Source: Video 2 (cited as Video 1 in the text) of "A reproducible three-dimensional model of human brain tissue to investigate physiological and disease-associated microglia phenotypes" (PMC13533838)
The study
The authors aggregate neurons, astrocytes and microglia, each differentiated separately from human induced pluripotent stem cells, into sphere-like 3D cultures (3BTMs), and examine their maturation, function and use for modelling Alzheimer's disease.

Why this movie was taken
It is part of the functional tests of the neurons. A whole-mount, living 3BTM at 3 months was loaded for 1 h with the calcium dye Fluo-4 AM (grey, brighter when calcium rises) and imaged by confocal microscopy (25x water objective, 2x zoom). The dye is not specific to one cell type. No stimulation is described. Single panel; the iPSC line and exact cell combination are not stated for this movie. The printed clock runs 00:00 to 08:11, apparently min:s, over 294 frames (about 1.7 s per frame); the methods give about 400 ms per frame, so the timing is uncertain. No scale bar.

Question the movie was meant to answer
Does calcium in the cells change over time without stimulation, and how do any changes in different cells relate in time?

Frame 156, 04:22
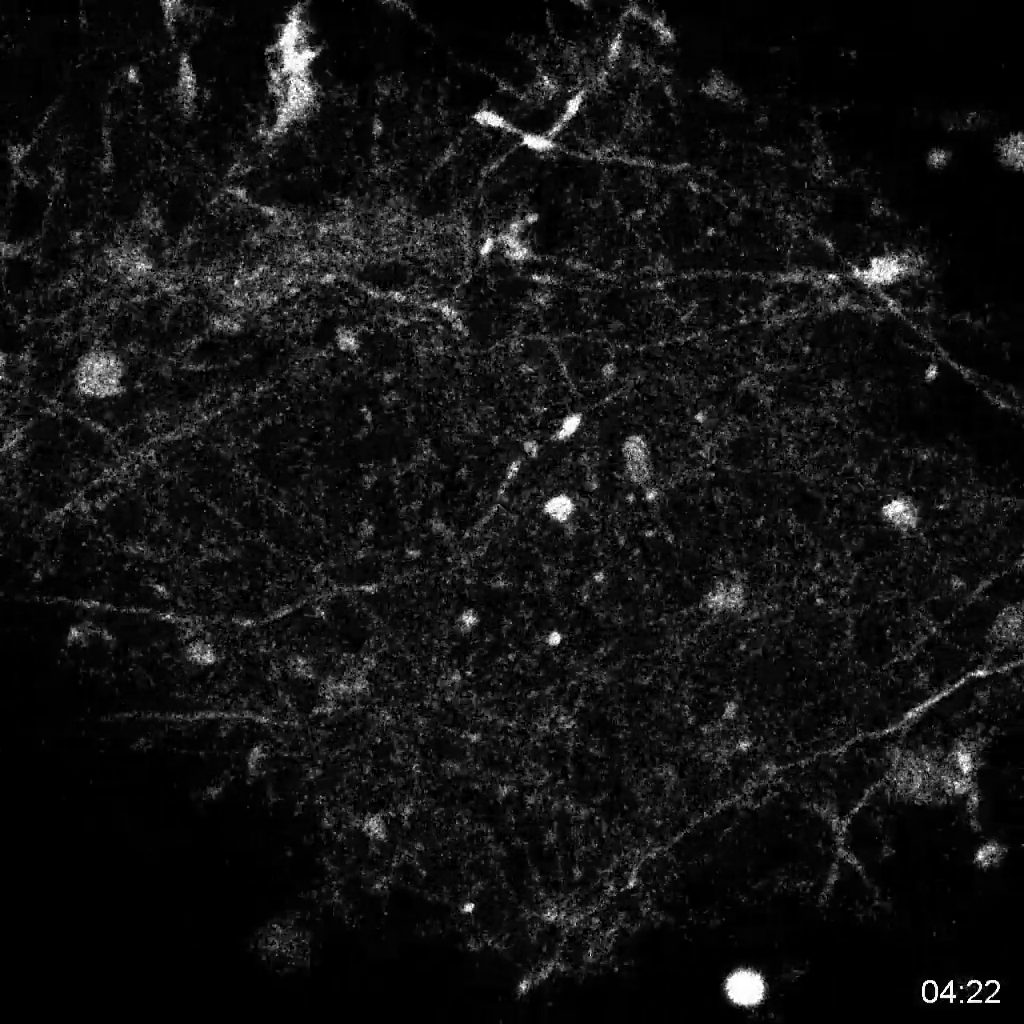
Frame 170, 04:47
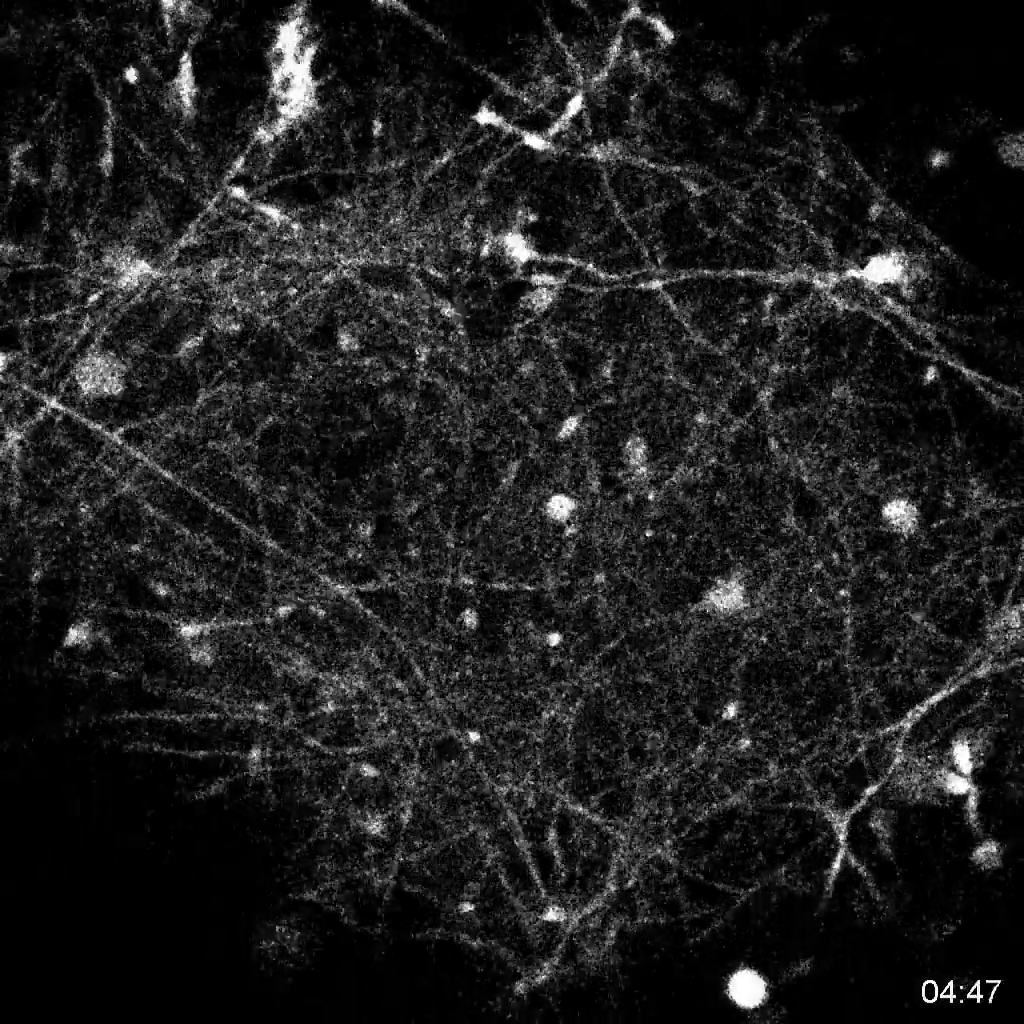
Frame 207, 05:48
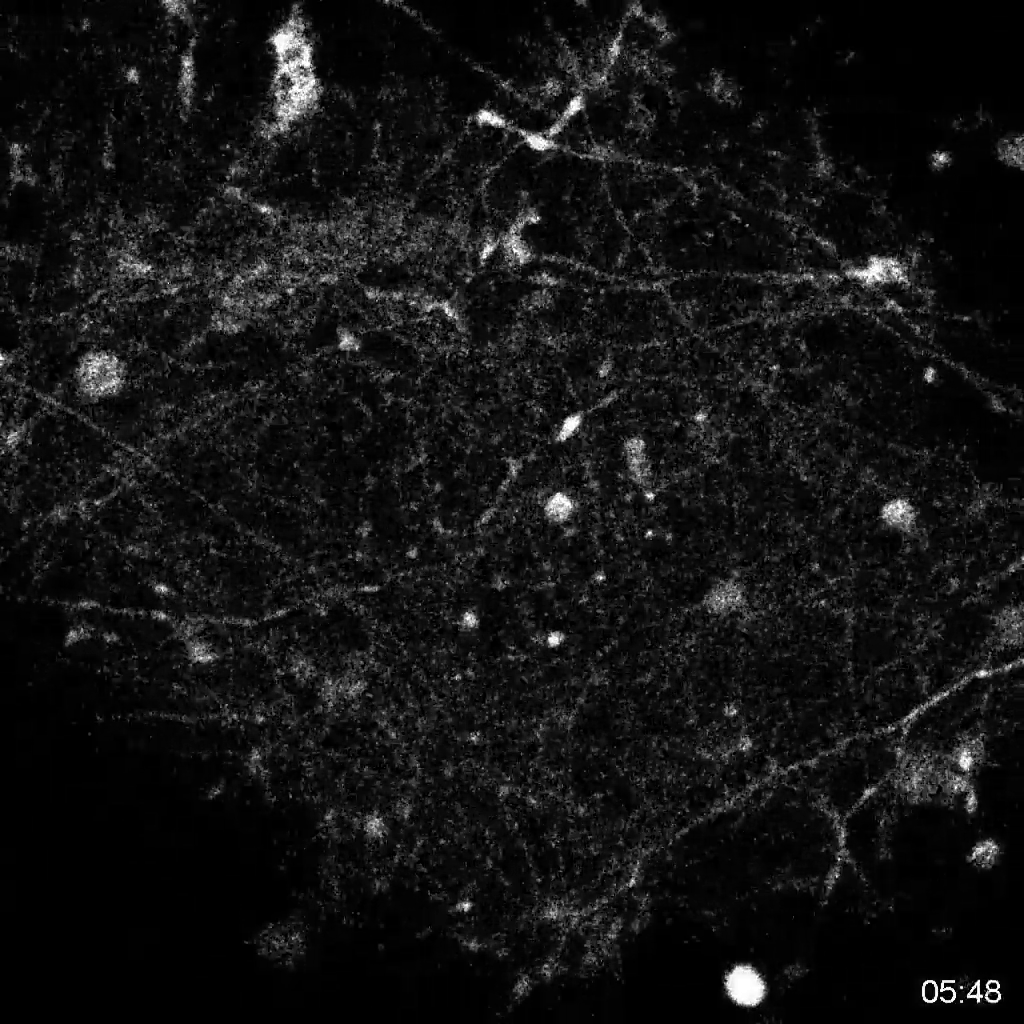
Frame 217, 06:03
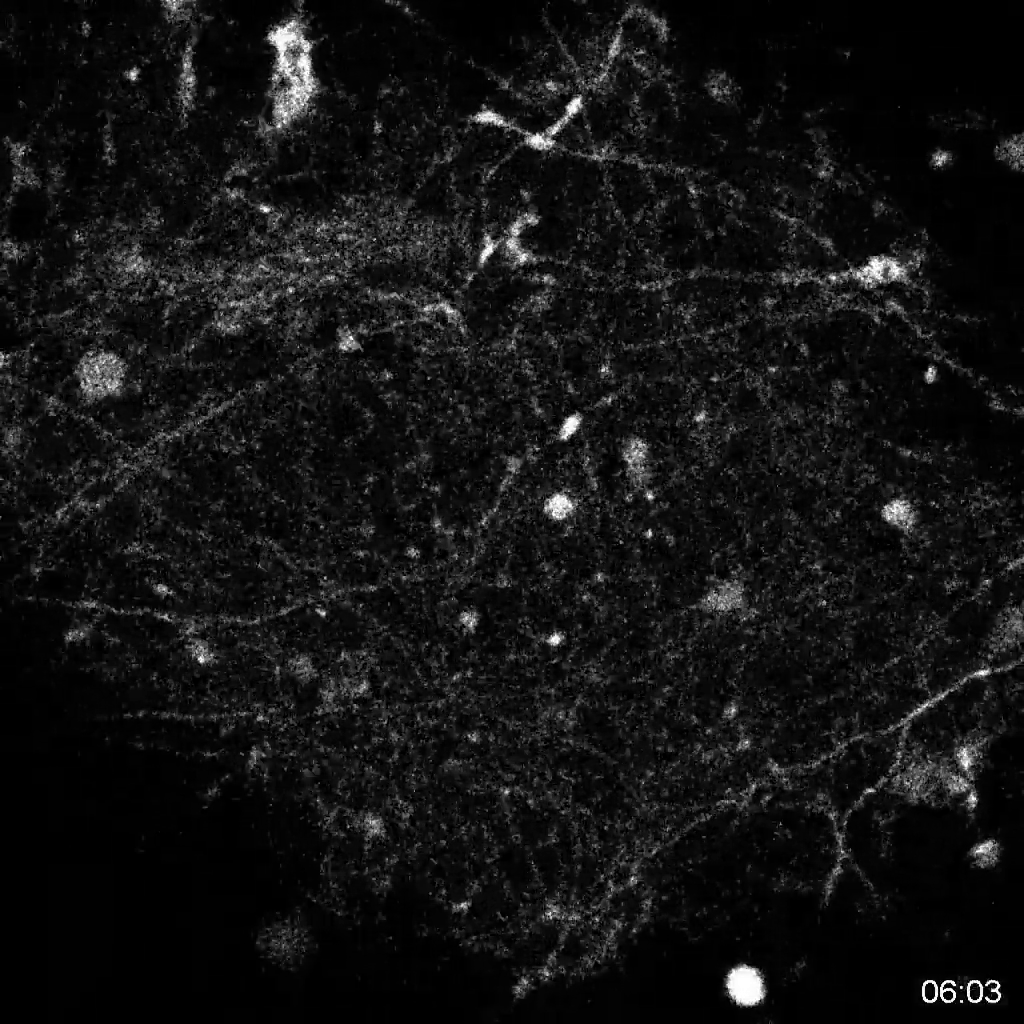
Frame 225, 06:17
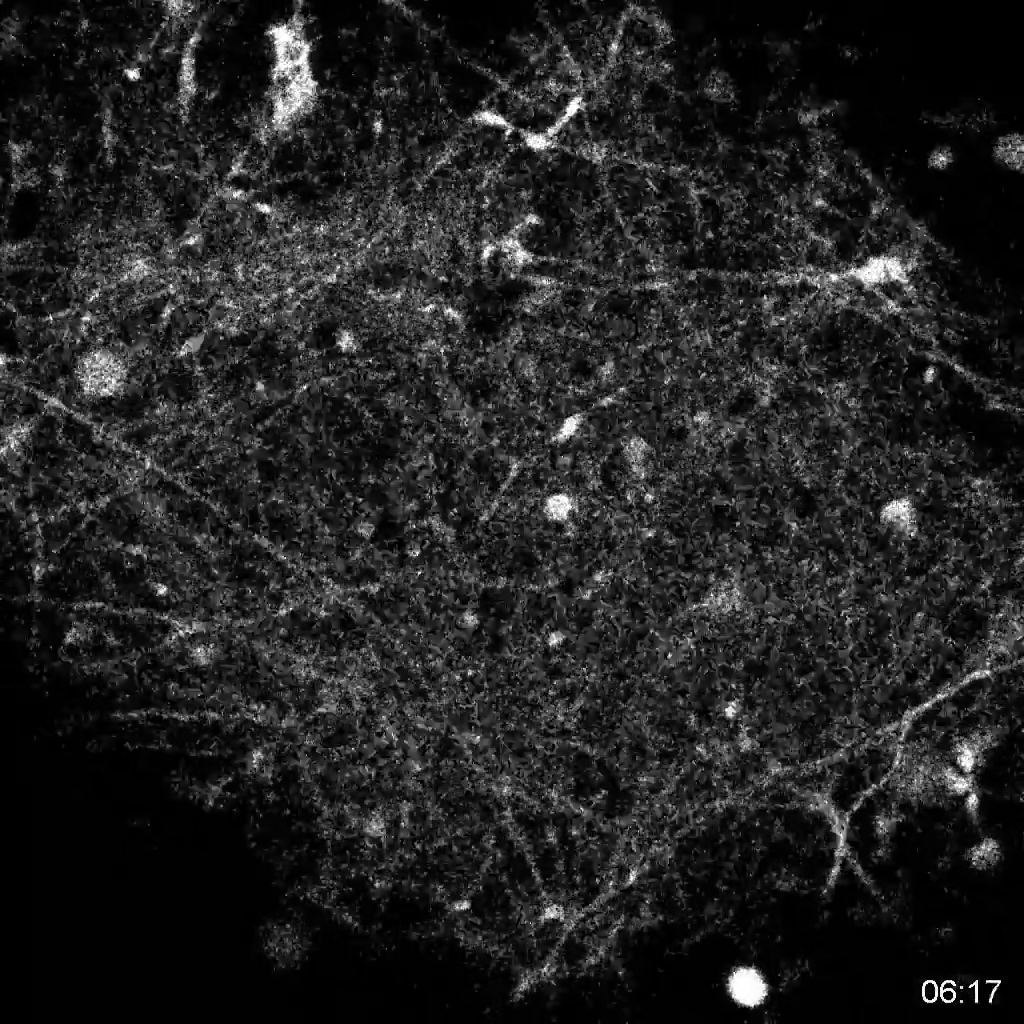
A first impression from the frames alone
A bounded calcium wave crosses one patch of neuropil while the rest of the network is near rest. Seen (notes): from 05:04 the felt end next to the bright soma more than doubles with a sharp outline, the middle joins at 05:05 and the far end by 05:07 as the start dims. The patch gets brighter than in the long bursts, while the rest of the mesh stays low. Every other clear rise in the movie appears field-wide without a front, so this is a different kind of signal. Known: astrocytes release calcium from the ER through IP3 receptors in slower waves that can fill a cell's branched territory. Inference: one astrocyte answers the long burst that ended about 17 s earlier. The soma brightens about 1 s after the adjoining felt end, so the wave may begin in processes and not in the cell body. A tight neuronal cluster or local damage could also do this. It happened once.

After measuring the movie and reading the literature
A patch of brain-model tissue lights up alone
In a lab-grown ball of human brain cells, one patch of fine processes (roughly 50 micrometres wide, by inference) lit up and spread to its edges while the network around it was quiet; an overlapping patch had lit up about four minutes earlier together with a network flash, and one astrocyte signalling in its own territory is the likeliest but untested cause.

What cannot be tested comes first: this movie has no cell marker and no drug, so which cell lit up, and by what mechanism, is inference. Everything here rests on one patch and two events.

The event itself is real. At frame 180 part of a felt of fine processes tripled in brightness with a sharp edge, while the rest of the mesh stayed near rest. Over the next two frames it filled the patch, chiefly westward, as the start dimmed, and it then faded over several frames. Scan bands exist in the movie but cross its whole width; with the same rows subtracted the event stands at +49 grey levels, against at most +9.5 for the same shape at 144 other positions.

Four details of the first reading change. It happened twice: at frame 26 an overlapping patch lit up under a field-wide flash that hides it from the eye. It began some way from the bright soma, not beside it, and the soma's small rise may be light from the felt. Only the starting region outshone the long bursts. And the answer to a preceding burst is not supported: one of two testable long bursts was followed by an event.

The best explanation is one astrocyte signalling through its territory, about two in three. For it are the filled, bounded shape, the spread over seconds, the repeat, the quarter share of astrocytes and a dye that reports slow glial signals well. Against it, the two outlines agree only partly (Jaccard 0.56), no front is visible in the first event, the felt joins every long network burst, and about ten seconds is short for a whole-territory event. Size and speed, about 47 by 23 micrometres and 4 to 9 micrometres per second, depend on an assumed field width and an uneven clock. A neuronal cluster is the main rival.

The paper's text reports only synchronised activity. Neither supplement read adds to this. Its figures were not available here, so Extended Data Fig. 4g is unseen. The nearest paper opened describes astrocyte surges in living mice. What remains new is the setting, and one event during network quiet. The search was limited. This is a new example of a known behaviour, worth an astrocyte-targeted indicator.

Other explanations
Local neuronal cluster or dendritic tuft, about 16%. For: the felt joins every long burst, and event 1 coincides with a network flash. Against: network bursts light long fibres across the field, while event 2 lights no outgoing fibre and needs ~3 s to fill the patch.
Microglial event, about 9%. For: microglia may be present (cell mix not stated); spontaneous microglial signals are commoner in processes (abstract only, PMC10791787). Against: filled territory, unlike the sparse branches in the injury movie.
Two or more adjoining astrocytes, a variant inside the best reading: Jaccard 0.56 allows it.
Local damage or dye release, about 6%. Against: full return to baseline, no shape change, second event.
Imaging artefact, about 4%. Raster banding is real (f110, f159, f281-283) but crosses the whole width; same-row subtraction leaves the event. Uneven clock steps limit the timing and speed, not the bounded shape.

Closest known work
Nearest opened: PMC11649242, mouse cortex in vivo: astrocyte calcium starts in the arborization and becomes a whole-cell surge above ~23% active domains, IP3R2 needed. Same: local start, then spread over a bounded cell-sized area. Differs: identified astrocytes, sensory-evoked, ~1000 responses; here no identity and 2 events. Left as new: only the setting (assembled human iPSC tissue) and one event during network quiet.
PMC11089000 (opened): mouse hippocampus, spread from processes to soma over seconds, arousal-gated.
PMC11727817 (opened): Fluo-4 AM slices; glial loading and slow, sometimes spontaneous glial waves.
PMC10684574 (opened): human iPSC neuron + astrocyte spheroids; synchronous oscillations in the passages read, no bounded wave there.
PMC9548438 (opened): says somatic astrocyte activity often expands to the whole territory for tens of seconds.
PMC10791787, PMC3342170, PMC7363746, PMC9247335: search openings only, not opened.

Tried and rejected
Tile-wise search for other local events: frames 110, 144-151, 159 and 277-283 were flagged; those I viewed are broad zones or horizontal bands, not patches. Burst-triggered reading: 1 of 2 testable long bursts, not supported. Soma-after-felt timing: ROIs overlap by 52%. My earlier wording that the start lay at the end touching the soma was wrong: the maximum is in the second fifth (x 404-468). Same-shape null at 144 positions: maximum 9.5. 2D movie: the bright cell near f310 is one soma with a process; the f212 peak is a global brightness jump. Figure opening refused.

